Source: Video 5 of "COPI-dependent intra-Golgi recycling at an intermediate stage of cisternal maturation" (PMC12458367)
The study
The authors film Golgi cisternae, which are separate and not stacked in Saccharomyces cerevisiae, to ask which vesicle pathways recycle resident Golgi proteins.

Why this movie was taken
It belongs to a test of the COPI vesicle coat. Cells carry the COPI subunit Sec21-FRB and the ribosomal protein Rpl13A-FKBPx2; rapamycin tethers COPI to ribosomes to partially inactivate it. Green is GFP-Vrg4, an early Golgi protein; red is Sec7-mScarlet, a late Golgi marker. Each frame is an average projection of a confocal z-stack, live, at 23°C. Upper panel: complete projection. Lower panel: the same field edited to show only one tracked cisterna, so it is without coloured signal when that cisterna is not detected. Frames are 2 s apart; the clock (min:s) runs 00:00 to 06:00, with zero at 4 min after rapamycin addition if this is Video 5. No scale bar is seen.

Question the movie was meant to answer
How do Vrg4 and Sec7 signals in a single cisterna change over time when COPI activity is compromised?

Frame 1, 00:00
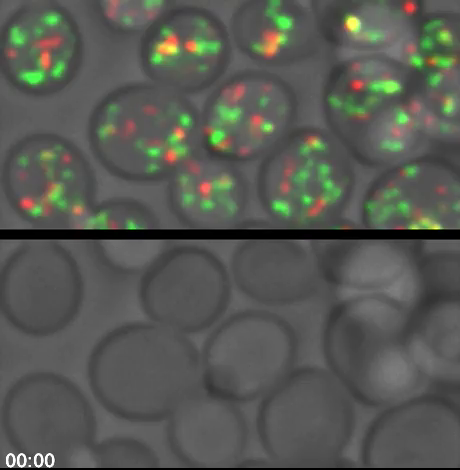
These budding yeast cells each carry many separate Golgi cisternae, scattered through the cytoplasm instead of stacked, so a single compartment can be followed as it ages. In earlier work on untreated yeast, a cisterna first holds early residents such as Vrg4, the GDP-mannose transporter, then loses them as it acquires late proteins such as Sec7, the Arf exchange factor of the trans-Golgi network. Because the cisterna itself matures, residents must be carried back to younger cisternae in vesicles; other work assigns Vrg4 mainly to an early COPI-dependent pathway (PMC13228508). Rapamycin has been joining Sec21-FRB to FKBP-tagged ribosomes for about 4 min, so COPI inactivation is probably still developing: with a mitochondrial anchor, COPI capture peaked only at 10–15 min (PMC4758959). The test is whether Vrg4 still departs before or as Sec7 arrives.

At this moment the cells still have distinct early and late cisternae: most spots carry mainly GFP-Vrg4 or mainly Sec7, so Golgi polarity has not collapsed. Several spots show both markers, which could be cisternae in transition, delayed Vrg4 removal, or neighbours superimposed by the projection; one frame cannot distinguish these. The tracked cisterna has no signal in the isolated view, so it probably has not yet formed or gathered detectable marker.

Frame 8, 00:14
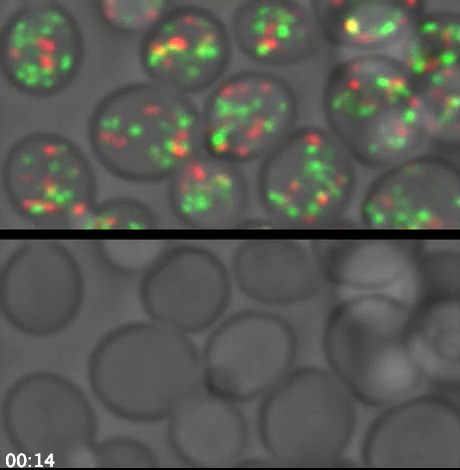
The cisternae mainly move about, and none clearly changes identity. In earlier work on yeast, the switch from early to late markers takes tens of seconds to minutes, so 14 s is short for a full conversion. Vrg4 and Sec7 cisternae shift and regroup within seconds, probably by diffusing through the cytoplasm, yet most keep their own marker. In the central cell, a bright Vrg4 cisterna stays beside a Sec7-bearing one without the two signals merging, so close contact alone does not mix these residents.

This helps with the double-labelled spots: some overlap is fleeting. At the top of the cell to its lower right, a mixed spot resolves into a Sec7 structure with Vrg4 beside it, more likely neighbours separating than Vrg4 being exported. Other overlaps persist and could still be transitional cisternae. The tracked cisterna remains undetected, so any effect of COPI loss on its maturation cannot yet be judged.

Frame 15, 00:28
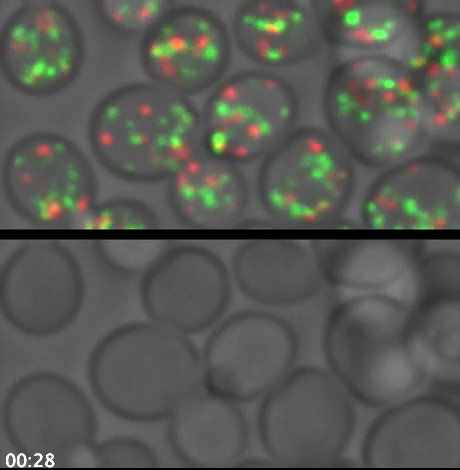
The Golgi still shows no clear early-to-late conversion, and the cisternae keep regrouping faster than they mature. In the upper-right cell, the strongly double-labelled spot separates within a few seconds into a bright Vrg4 cisterna with Sec7 beside it. Maturation would remove Vrg4 and keep Sec7, so this was more likely two neighbours superimposed by the projection than one cisterna changing identity.

In the large cell left of centre, two weak Sec7 structures near the left side give way to one compact, brighter one. One structure may have moved toward the nearby Vrg4 cisterna, which briefly shows overlapping Sec7 but stays mainly Vrg4-positive; Sec7 recruitment or fusion of late cisternae is also possible. In the central cell, the adjacent Vrg4 and Sec7 signals, distinct at 00:14, now overlap partly.

The tracked cisterna remains undetected, leaving the COPI question open.

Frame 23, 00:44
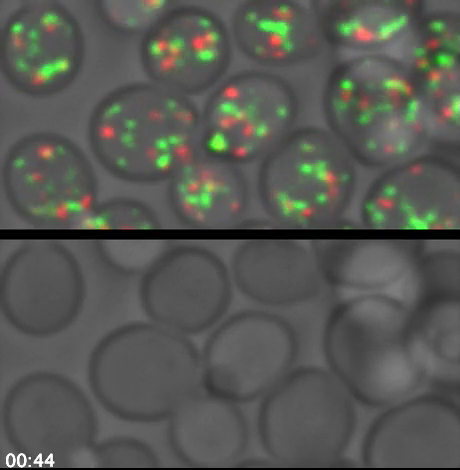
In the central cell, the overlap seen at 00:28 resolves in the opposite direction from maturation. The bright structure near the cell edge loses most of its Sec7 signal over about 14 s but keeps strong Vrg4. An early cisterna turning late would lose Vrg4 and gain Sec7, so this was probably a Vrg4 cisterna overlapping a separate Sec7 compartment that moved away. A single compartment that lost its Sec7 is the other reading, and it matters here: after COPI was anchored in earlier work, many hybrid Golgi structures lost and regained Sec7 while keeping Vrg4 (PMC4758959). One such episode cannot decide between them.

In the cell to its lower right, clustered Vrg4 cisternae spread into a strand-like array by 00:36–00:38, then appear as separate spots again. The Sec7 structure at the top fades there while Sec7 strengthens along the adjacent side, probably by movement, though loss from one cisterna and recruitment to another would look similar. The strands could be touching cisternae, briefly stretched membranes, or motion blurred during the z-stack.

Distinct early and late cisternae persist, and the tracked one is still undetected.

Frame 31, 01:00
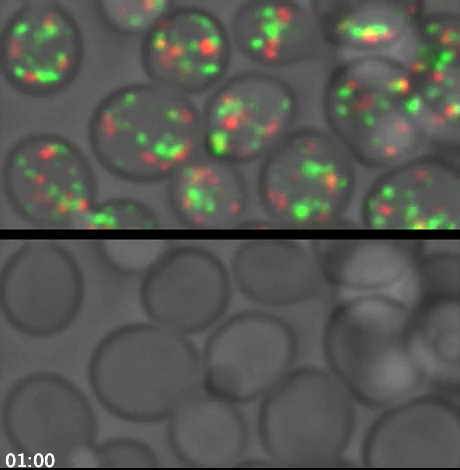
The bright Vrg4 structure at the edge of the central cell regains overlapping Sec7 while keeping strong Vrg4. The Sec7 overlap is weak at 00:52, clearer from 00:54, and covers much of the structure by 01:00. This return suits a separate late cisterna drifting in and out of overlap, but a cisterna recruiting Sec7 before it has exported Vrg4 would look the same. So would a hybrid compartment that keeps Vrg4 while Sec7 comes and goes, the behaviour reported after COPI anchoring (PMC4758959); telling these apart needs proof that the two markers share one membrane.

In the large cell left of centre, two faint Vrg4 spots become an elongated, then compact structure before spreading into separate spots again, all within about 16 s. These are probably early cisternae touching and parting, though brief fusion and fission cannot be excluded. On the opposite side of that cell, Vrg4 cisternae gather into an arc with Sec7 mostly along its outer edge, so the two residents remain largely segregated even when crowded.

The tracked cisterna is still undetected, and no complete early-to-late conversion is clear.

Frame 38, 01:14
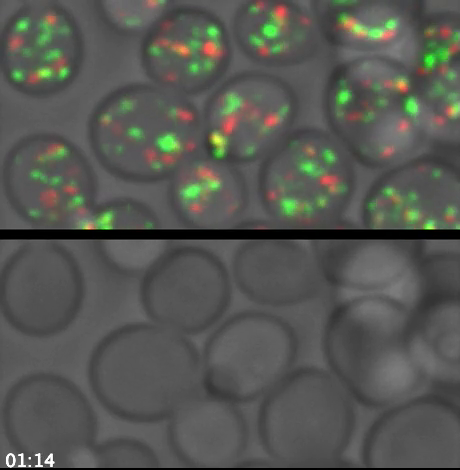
In the central cell, the structure at the cell edge now looks more like a candidate for genuine Vrg4–Sec7 co-residence. Its double signal has lasted about 20 s since 00:54, and from about 01:04 it occupies the inward-facing part, while a mainly Vrg4-positive part remains nearer the edge. This could be a cisterna gaining Sec7 before it has cleared Vrg4, beside an earlier cisterna. That weakens my preference for a late cisterna drifting through, but a lasting association of separate compartments would look the same. Even a real overlap would need to outlast normal maturation before it implied poor COPI retrieval.

In the large cell left of centre, the Vrg4 arc gathers into one compact, bright structure while Sec7 stays around it, so early cisternae have probably clustered or fused. In the cell to the lower right of the central cell, the opposite happens: a Vrg4 bar spreads and resolves into separate spots, suggesting reversible clustering.

The tracked cisterna remains undetected.

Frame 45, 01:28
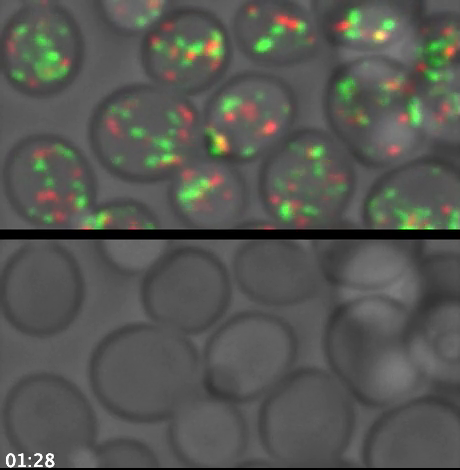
The candidate at the edge of the central cell keeps its double label for about 34 s in all, and its inward part shifts toward Sec7 by 01:28 while a mainly Vrg4-positive part remains beside it. This is the direction expected of maturation, with Sec7 arriving while Vrg4 remains, but altered overlap between two compartments could give the same shift. The duration alone does not show failed COPI retrieval.

In the large cell left of centre, the compact Vrg4 structure loosens from 01:16 and is several spots by 01:28. That favours reversible clustering over the stable fusion I allowed at 01:14.

In the cell to the lower right of the central cell, a Vrg4 cisterna and a Sec7-bearing neighbour near the top, separate at 01:14, partly overlap from 01:26. Because both signals were present before they met, this double label came from an encounter and not from conversion of one cisterna.

The tracked cisterna is still undetected.

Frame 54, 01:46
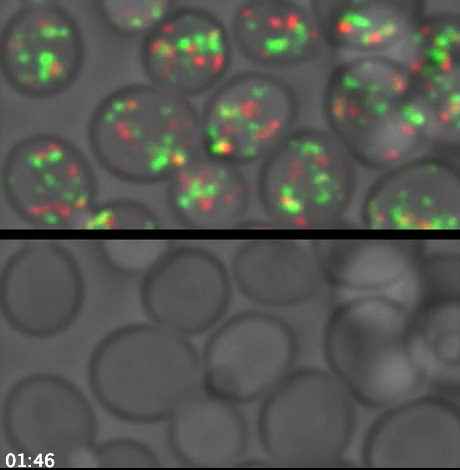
The cisterna candidate at the edge of the central cell does not complete its shift toward Sec7: the shift lasts until about 01:34 and then reverses. Its Sec7 signal falls by roughly half by 01:38 and only partly recovers, while Vrg4 regains strength; by 01:46 Vrg4 lies on one side and Sec7 on the other, with overlap between them, about 52 s after the double label began. This lack of conversion makes two closely apposed compartments more likely again, though a compartment that keeps Vrg4 while Sec7 comes and goes remains possible.

In the large cell left of centre, Vrg4 cisternae gather again, with Sec7 at the end nearest the small cell below. That Sec7 end gains Vrg4 signal by 01:40 and is a separate double-labelled spot by 01:46. It could be a transitional cisterna, but because Sec7 was visible before Vrg4 joined it, superposition or contact fits better than early-to-late maturation.

In the cell to the lower right of the central cell, the Vrg4–Sec7 pair near the top parts by 01:32, supporting a passing encounter. The tracked cisterna remains undetected.

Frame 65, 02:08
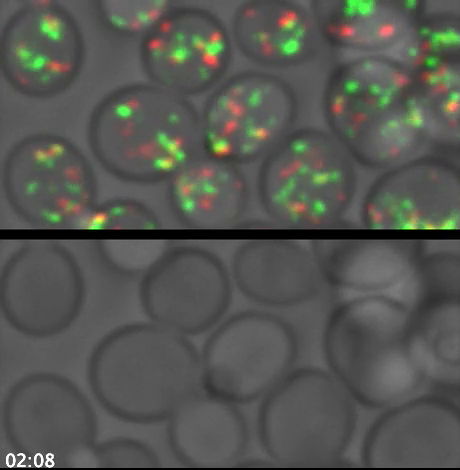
The long-lived candidate at the edge of the central cell again looks like two touching cisternae more than one steadily converting. Its Vrg4 and Sec7 parts pull apart from 01:54 and are nearly distinct at 02:04, both still bright, then overlap again by 02:08. They lie over a small dark body, possibly a bud, at the edge of the cell in transmitted light; in a space so small, separate cisternae would meet often. Swinging Sec7 with lasting Vrg4 is also what COPI-depleted hybrid structures do (PMC4758959), but the untreated control movie has sites with the same behaviour, so this one is not evidence of failed COPI retrieval.

A better maturation candidate is in the cell to its lower right. A structure near the lower left side of that cell is strong in Vrg4 with overlapping Sec7 until 01:54, becomes patchy, and by 02:04–02:08 is mainly Sec7 with weaker Vrg4. Vrg4 export could do this in about 10–15 s, but a Vrg4 cisterna separating from a Sec7 neighbour is equally plausible, since Vrg4 spots lie close by.

In the large cell left of centre, the double-labelled spot seen at 01:46 looks mainly Sec7-positive by 01:50, then is lost in a reorganizing Vrg4 cluster. The tracked cisterna remains undetected.

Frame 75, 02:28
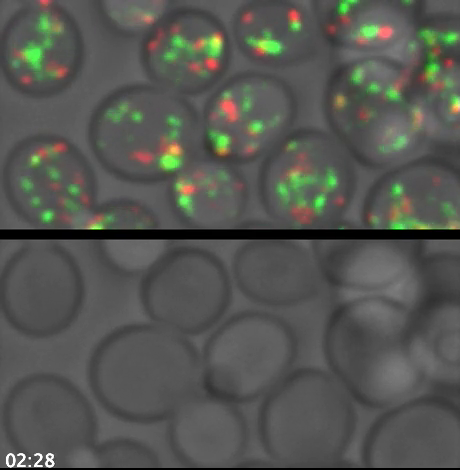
Late cisternae gather in the central cell without picking up Vrg4. Two bright Sec7 structures stay separate until 02:18, touch by 02:22 and form one compact mass by 02:28. This is probably clustering or fusion of late cisternae that have already cleared Vrg4; the projection cannot tell which. At that cell's edge, Vrg4 stays dominant while its Sec7 overlap shrinks, then persists mainly at one end, again favouring two compartments.

The candidate in the cell to the lower right remains Sec7-rich, and by 02:28 shows little Vrg4. That fits completed maturation, but bright Vrg4 cisternae beside it keep simple separation plausible.

In the large cell left of centre, Vrg4 cisternae condense into one bright structure. Next to it, a double-labelled spot lasts from about 02:12 and looks richer in Sec7 by 02:28, making it a possible transitional cisterna, though crowding could mimic this. The tracked cisterna remains undetected.

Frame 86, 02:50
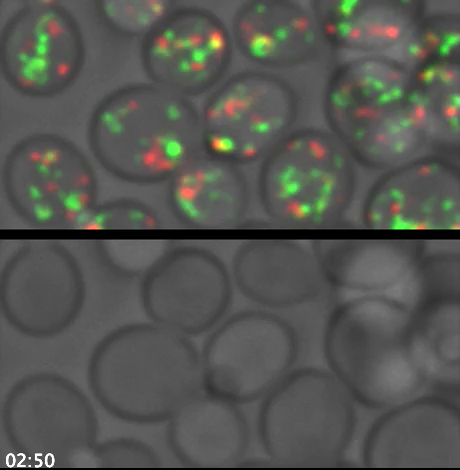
In the central cell, the paired structure at the edge now offers a more ordered maturation candidate. Vrg4 and Sec7 overlap broadly at 02:32. From 02:40 a double-labelled part sits beside a mainly Vrg4 part, and by 02:50 its outer end is Sec7-rich. One cisterna may be recruiting Sec7 and clearing Vrg4 next to a younger neighbour, but this pair has swung apart and back before, so separation remains plausible.

In the large cell left of centre, the double-labelled spot merges with the bright Vrg4 structure by 02:32. By 02:40 the group has sorted into a compact Vrg4 body and an adjoining Sec7 cluster, which stay distinct through 02:50. Crowding therefore explains this overlap better than slow Vrg4 retrieval.

The central cell's Sec7 mass loosens into an irregular arc by 02:50, favouring clustered late cisternae over the fusion I allowed at 02:28. The tracked cisterna remains undetected.

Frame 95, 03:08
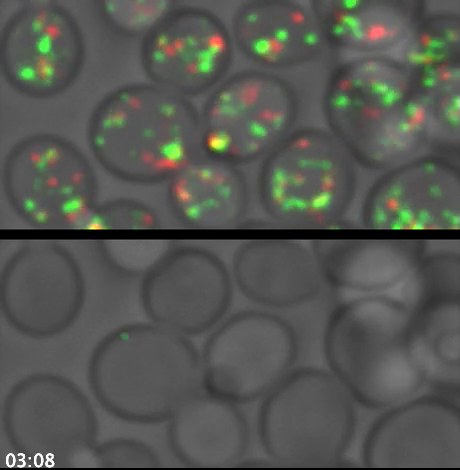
A new early cisterna has become detectable, so the single-compartment test now begins. The tracked cisterna lies near the top edge of the large cell left of centre: bare traces of Vrg4 show at 02:58 and 03:02, and at 03:08 it is a small, distinct Vrg4 spot without visible Sec7. That is the expected young state: it is probably gathering Vrg4, delivered with new cargo or recycled from older cisternae. About 7 min after rapamycin, some Vrg4 delivery evidently still occurs. The informative part is whether Vrg4 leaves once Sec7 arrives.

In the central cell, the Sec7 arc breaks into separate spots by about 03:00, so those late cisternae had probably clustered reversibly. The pair at the edge does not continue towards Sec7: its mainly Vrg4 side becomes double-labelled by 03:08 while Vrg4 stays strong, weakening the ordered conversion I proposed at 02:50.

In the cell to its lower right, Vrg4 cisternae spread into a ring, possibly around a large organelle such as the vacuole, though nothing here marks one.

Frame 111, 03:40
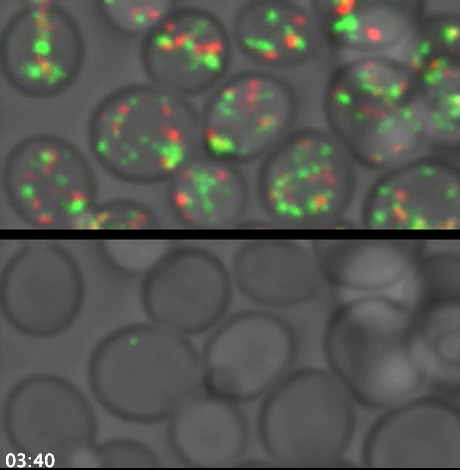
The tracked cisterna stays early through these 32 s and gathers Vrg4: its signal is almost lost at 03:10–03:12 and 03:20–03:22, then is stronger from 03:24 despite a dip at 03:30. It carries no detectable Sec7 and remains near the top edge of its cell. The net gain suggests that vesicles or new membrane are still delivering Vrg4, while some of the flicker may come from movement through the z-stack. It has probably not yet recruited the late Arf machinery, so Vrg4 persistence here cannot yet be blamed on COPI loss.

In the central cell, the pair at the edge again keeps strong Vrg4 while Sec7 withdraws to one end by 03:40, still favouring two compartments over conversion.

In the cell to its lower right, the Vrg4 ring breaks into spots by 03:18, and some later cross its middle. Near its lower edge, a Vrg4-rich double-labelled structure gives way to a more Sec7-rich one by 03:34–03:40; maturation is possible, but so is exchange of neighbours during the regrouping.

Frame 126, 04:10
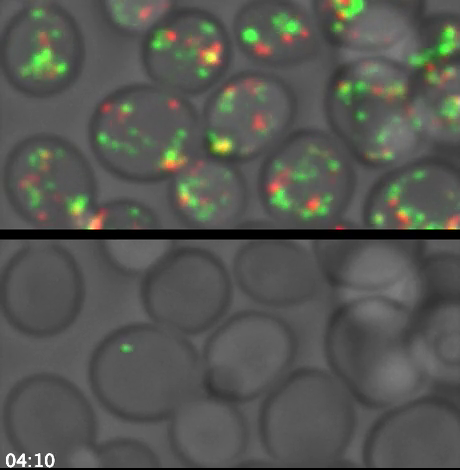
The tracked cisterna is still early, holding Vrg4 without detectable Sec7 about 72 s after its first trace. Its Vrg4 peaks around 03:44–03:52, roughly double its level a few seconds earlier, dips at 03:56 and 04:04, then recovers by 04:10, so filling has given way to a fluctuating plateau with no lasting loss. It has probably not yet recruited the Arf machinery that brings in Sec7. Sec7 structures lie nearby in its cell but are not assigned to it, and the COPI question remains open.

In the lower-right neighbour of the central cell, the structure near the lower edge continues from mixed label towards strong Sec7 by 04:04–04:10. That direction fits maturation with Vrg4 leaving, but distinct Vrg4 spots beside it allow simple separation.

In the central cell, an inner double-labelled spot parts into Sec7 and weaker Vrg4 neighbours by 03:50, favouring superposition. The pair at its edge instead compacts by 03:56 and keeps both strong signals through 04:10, the two now covering almost the same area. This could be co-residence, but its earlier separations make renewed close contact at least as likely.

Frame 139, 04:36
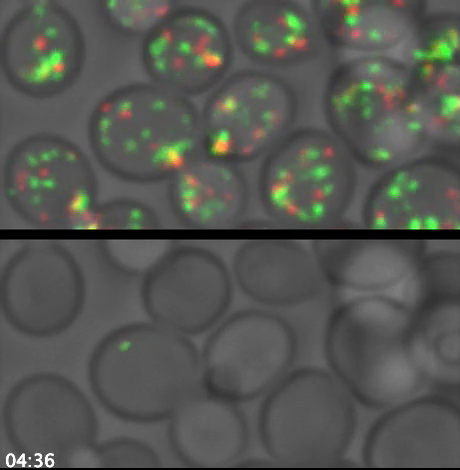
The tracked cisterna remains predominantly early about 98 s after its first trace. Its Vrg4 dims and recovers without a sustained decline, and faint hints of Sec7 at 04:32 and 04:36 are too weak and brief to mark the start of conversion. A brighter Sec7 structure lies against it in the complete projection, so neighbouring signal could explain them. Vrg4 clearance, the step that would test COPI, has not begun.

Across the field, early and late markers now overlap more than at the start: about 40% of the Sec7 area also carries Vrg4, against about 25% in the first two minutes, while the overlap expected from crowding has changed little. Some cisternae may be becoming hybrid as COPI is captured, the change reported with this same ribosomal anchor (PMC4758959). The rise is uneven between cells, and the untreated control shows a smaller one at this time.

The central cell's edge pair shifts towards Sec7 as its Vrg4 signal weakens, and it is strongly Sec7-rich by 04:36, with bright Vrg4 still beside it. Maturation next to an earlier cisterna fits, but so does another change in overlap.

In its lower-right neighbour, the Sec7-rich candidate moves inward and keeps its late identity. Along the left side, Vrg4 and Sec7 structures that were already adjacent overlap more by 04:32, suggesting an encounter.

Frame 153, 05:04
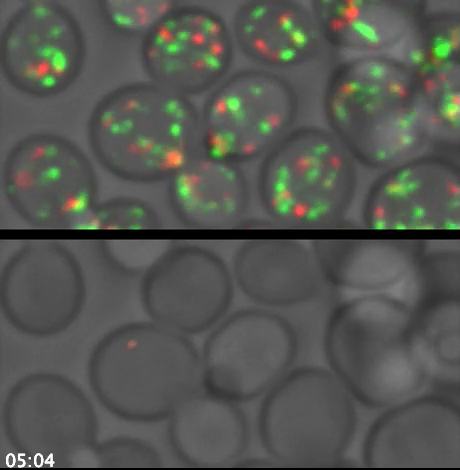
The tracked cisterna now matures, switching from Vrg4 to Sec7 in the order expected of an untreated cisterna. After a flicker of Sec7 at 04:38 it is again mainly Vrg4-positive at 04:40–04:42, gains lasting Sec7 from 04:44, carries both at 04:46–04:56, and is mainly Sec7-positive by 04:58–05:04. Lasting Sec7 thus begins about 106 s after the first trace of the cisterna. Vrg4 falls to half by about 04:47, while Sec7 is only beginning to rise, and most is gone within roughly 18 s. The double-labelled spot stands apart from other bright cisternae by 04:50, so conversion fits better than superposition, though the earlier Sec7 neighbour could have contributed to the first flicker.

The Vrg4 probably left in recycling vesicles. About 9 min after rapamycin, residual COPI is the simplest carrier, since COPI inactivation here is only partial and Vrg4 normally recycles by an early COPI-dependent route (PMC13228508); another carrier cannot be excluded, because the movie labels none.

In the central cell, the edge pair reverses from Sec7-rich to Vrg4-rich by 04:54, then separates into mixed patches, weakening the maturation reading I offered at 04:36.

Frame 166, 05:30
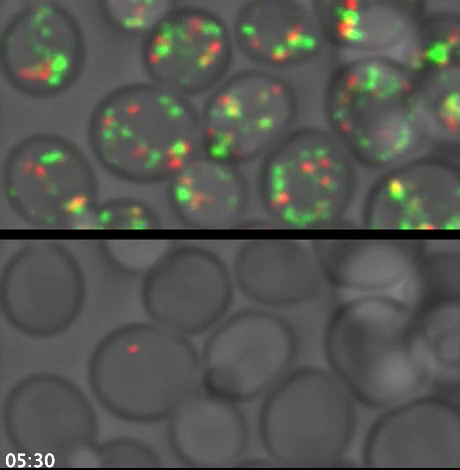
The tracked cisterna completes its conversion and remains late. A trace of Vrg4 is still visible with Sec7 at 05:08, weakens by 05:12, flickers once more at 05:18, and is undetectable from 05:20 through 05:30, while Sec7 strengthens. Most Vrg4 therefore left quickly, with a weak tail, and both markers were present together for about 25 s from 04:44. Vrg4 does not return in strength, which supports real export over a neighbour drifting away. Sec7 is probably now activating Arf for the vesicle traffic of the trans-Golgi network. With COPI being tethered in this cell, the loss shows that Vrg4 retrieval was not abolished. In the untreated control movie, the tracked cisterna loses most of its Vrg4 in about 15 s against about 18 s here; with one cisterna each, that is no measurable slowing, although Sec7 in the control is too faint to compare overlap.

In the central cell, adjacent Sec7 and Vrg4 structures near the upper left come to overlap by 05:30. Both were present beforehand, so this is probably an encounter. The edge pair is mainly Vrg4-positive again, favouring two compartments.

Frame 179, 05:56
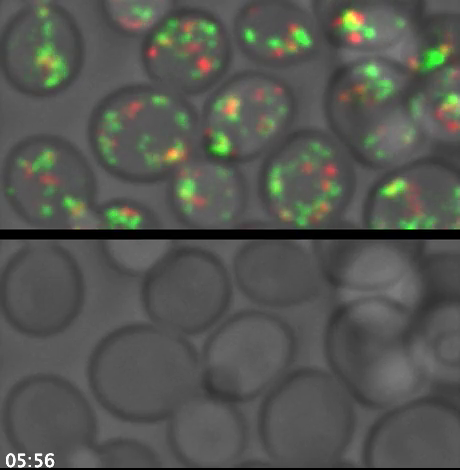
The isolated view of the tracked cisterna ends while it is still in full late life: Sec7 is near its brightest at 05:30, still strong at 05:32, and absent from 05:34, about 50 s after lasting Sec7 began and 154 s after the first trace of Vrg4. A late cisterna breaking into carriers should fade first. In the complete projection a Sec7 structure of the same brightness continues at the same place after 05:32 and spreads into a larger, more diffuse patch from about 05:50, so following the cisterna probably stopped when it could no longer be resolved from its neighbours. Its Sec7 loss is therefore not shown. This ending says nothing further about Vrg4 retrieval, which was already complete.

On the opposite side of that cell, a Vrg4 cisterna flanked by two Sec7 structures until 05:48 overlaps Sec7 by 05:52–05:56, more likely an encounter than conversion.

The central cell's upper-left structure becomes Sec7-rich by 05:44 and stays so, with Vrg4 beside it. That fits maturation better than I allowed at 05:30, though rearranged neighbours remain possible.

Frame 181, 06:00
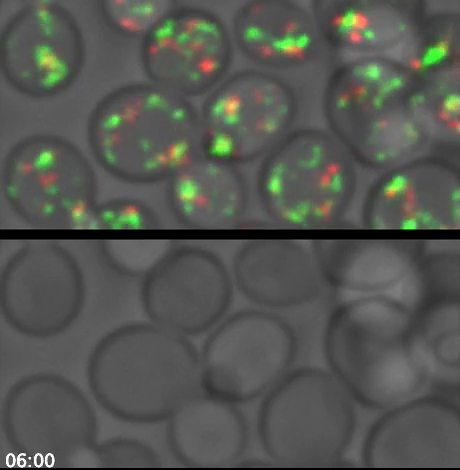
Many early and late cisternae are still distinct as the movie ends, and some overlaps between them keep resolving. On the opposite side of the large cell, the Vrg4–Sec7 overlap seen at 05:56 separates into a Vrg4-rich structure with Sec7 beside it by 06:00, supporting an encounter over conversion. A double-labelled structure in the cell at the lower right similarly sorts into a Vrg4 body with Sec7 at one end. The central cell's upper-left structure stays Sec7-rich, still compatible with maturation.

The tracked cisterna does not reappear in the isolated view. Its history is early residence, about 25 s of overlap, Vrg4 loss, and continued Sec7 until tracking stopped. In earlier yeast work, COPI tethering produced persistent hybrid Golgi structures (PMC4758959). Here, 10 min after rapamycin, many cisternae remain segregated and no single lasting hybrid is proven, yet Vrg4 covers nearly 40% of the Sec7 area against about 25% early on; the untreated control ends where it began. Hybrids may thus be accumulating while residual COPI, or another carrier, still retrieves Vrg4 from some cisternae. Deciding between these, or detecting slowed clearance, requires many cisternae in both conditions.

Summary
Budding yeast cells keep early Golgi cisternae, marked by Vrg4, apart from late ones, marked by Sec7. Each cisterna matures as residents leave and late proteins arrive. From 00:00 to 06:00, about 4–10 min after rapamycin began tethering COPI to ribosomes, both kinds persist in most cells while cisternae cluster, touch and separate within seconds. Most single Vrg4–Sec7 overlaps in the complete projection are therefore ambiguous, and many resolve as neighbours meeting. Taken together, however, overlap grows: about 25% of the Sec7 area carries Vrg4 in the first two minutes and nearly 40% at the end, with little change in the untreated control.

The tracked cisterna gives the clearest history. Bare traces of Vrg4 appear at 02:58 and a distinct spot at 03:08. Vrg4 accumulates until about 03:45, then fluctuates around a plateau. Sec7 flickers at 04:38 and lasts from 04:44; Vrg4 is half gone by about 04:47, Sec7 dominates by 04:58, and the last weak Vrg4 is at 05:18. Sec7 is still strong at 05:32, when tracking stops; a Sec7 structure continues at the same place, so its loss is not shown. Vrg4 was probably exported in recycling vesicles.

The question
Partly answered. In the tracked cisterna, Vrg4 persists alone from about 03:00 to 04:44, overlaps Sec7 for about 25 s, and is essentially gone by 05:20. The isolated views at 04:36, 04:46–05:04 and 05:20–05:32 show this best. Partial COPI inactivation therefore did not prevent Vrg4 from leaving as Sec7 arrived. Most of the loss took about 18 s, against about 15 s in the one cisterna tracked in the untreated control, so no slowing can be claimed. Residual COPI is the simplest carrier, because Vrg4 normally follows an early COPI-dependent pathway (PMC13228508) and strong COPI anchoring makes it stay (PMC4758959). The movie shows neither COPI nor vesicles, so it cannot say which carrier acted or how much COPI remained in this cell.

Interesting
1. Vrg4 and Sec7 overlap increasingly across the field from about 03:20, in some cells much more than others. This could be hybrid Golgi forming as COPI is captured, or more clustering. Moderate confidence in the rise, low in its cause, since it is one movie per condition and the control varies too. Test: score overlap in full 3D in many cells, with and without rapamycin, over 20 min.

2. Vrg4 stays strong at one edge of the central cell for six minutes while Sec7 rises and falls several times. Persistent Vrg4 with cycling Sec7 is the published sign of COPI loss (PMC4758959), but the untreated control has similar sites, and this one lies over a small dark body that may be a bud, where separate cisternae would be confined together. Persistence: confident; cause: a guess. Test: add a bud-neck marker and photobleach to detect membrane continuity.

3. Vrg4 leaves the tracked cisterna abruptly after a long plateau, and is half gone about 9 s before Sec7 reaches half its final level. Export may be switched on by a maturation step that slightly precedes most Sec7 recruitment. Moderate confidence from one cisterna. Test: measure many cisternae with COPI and Arf reporters.

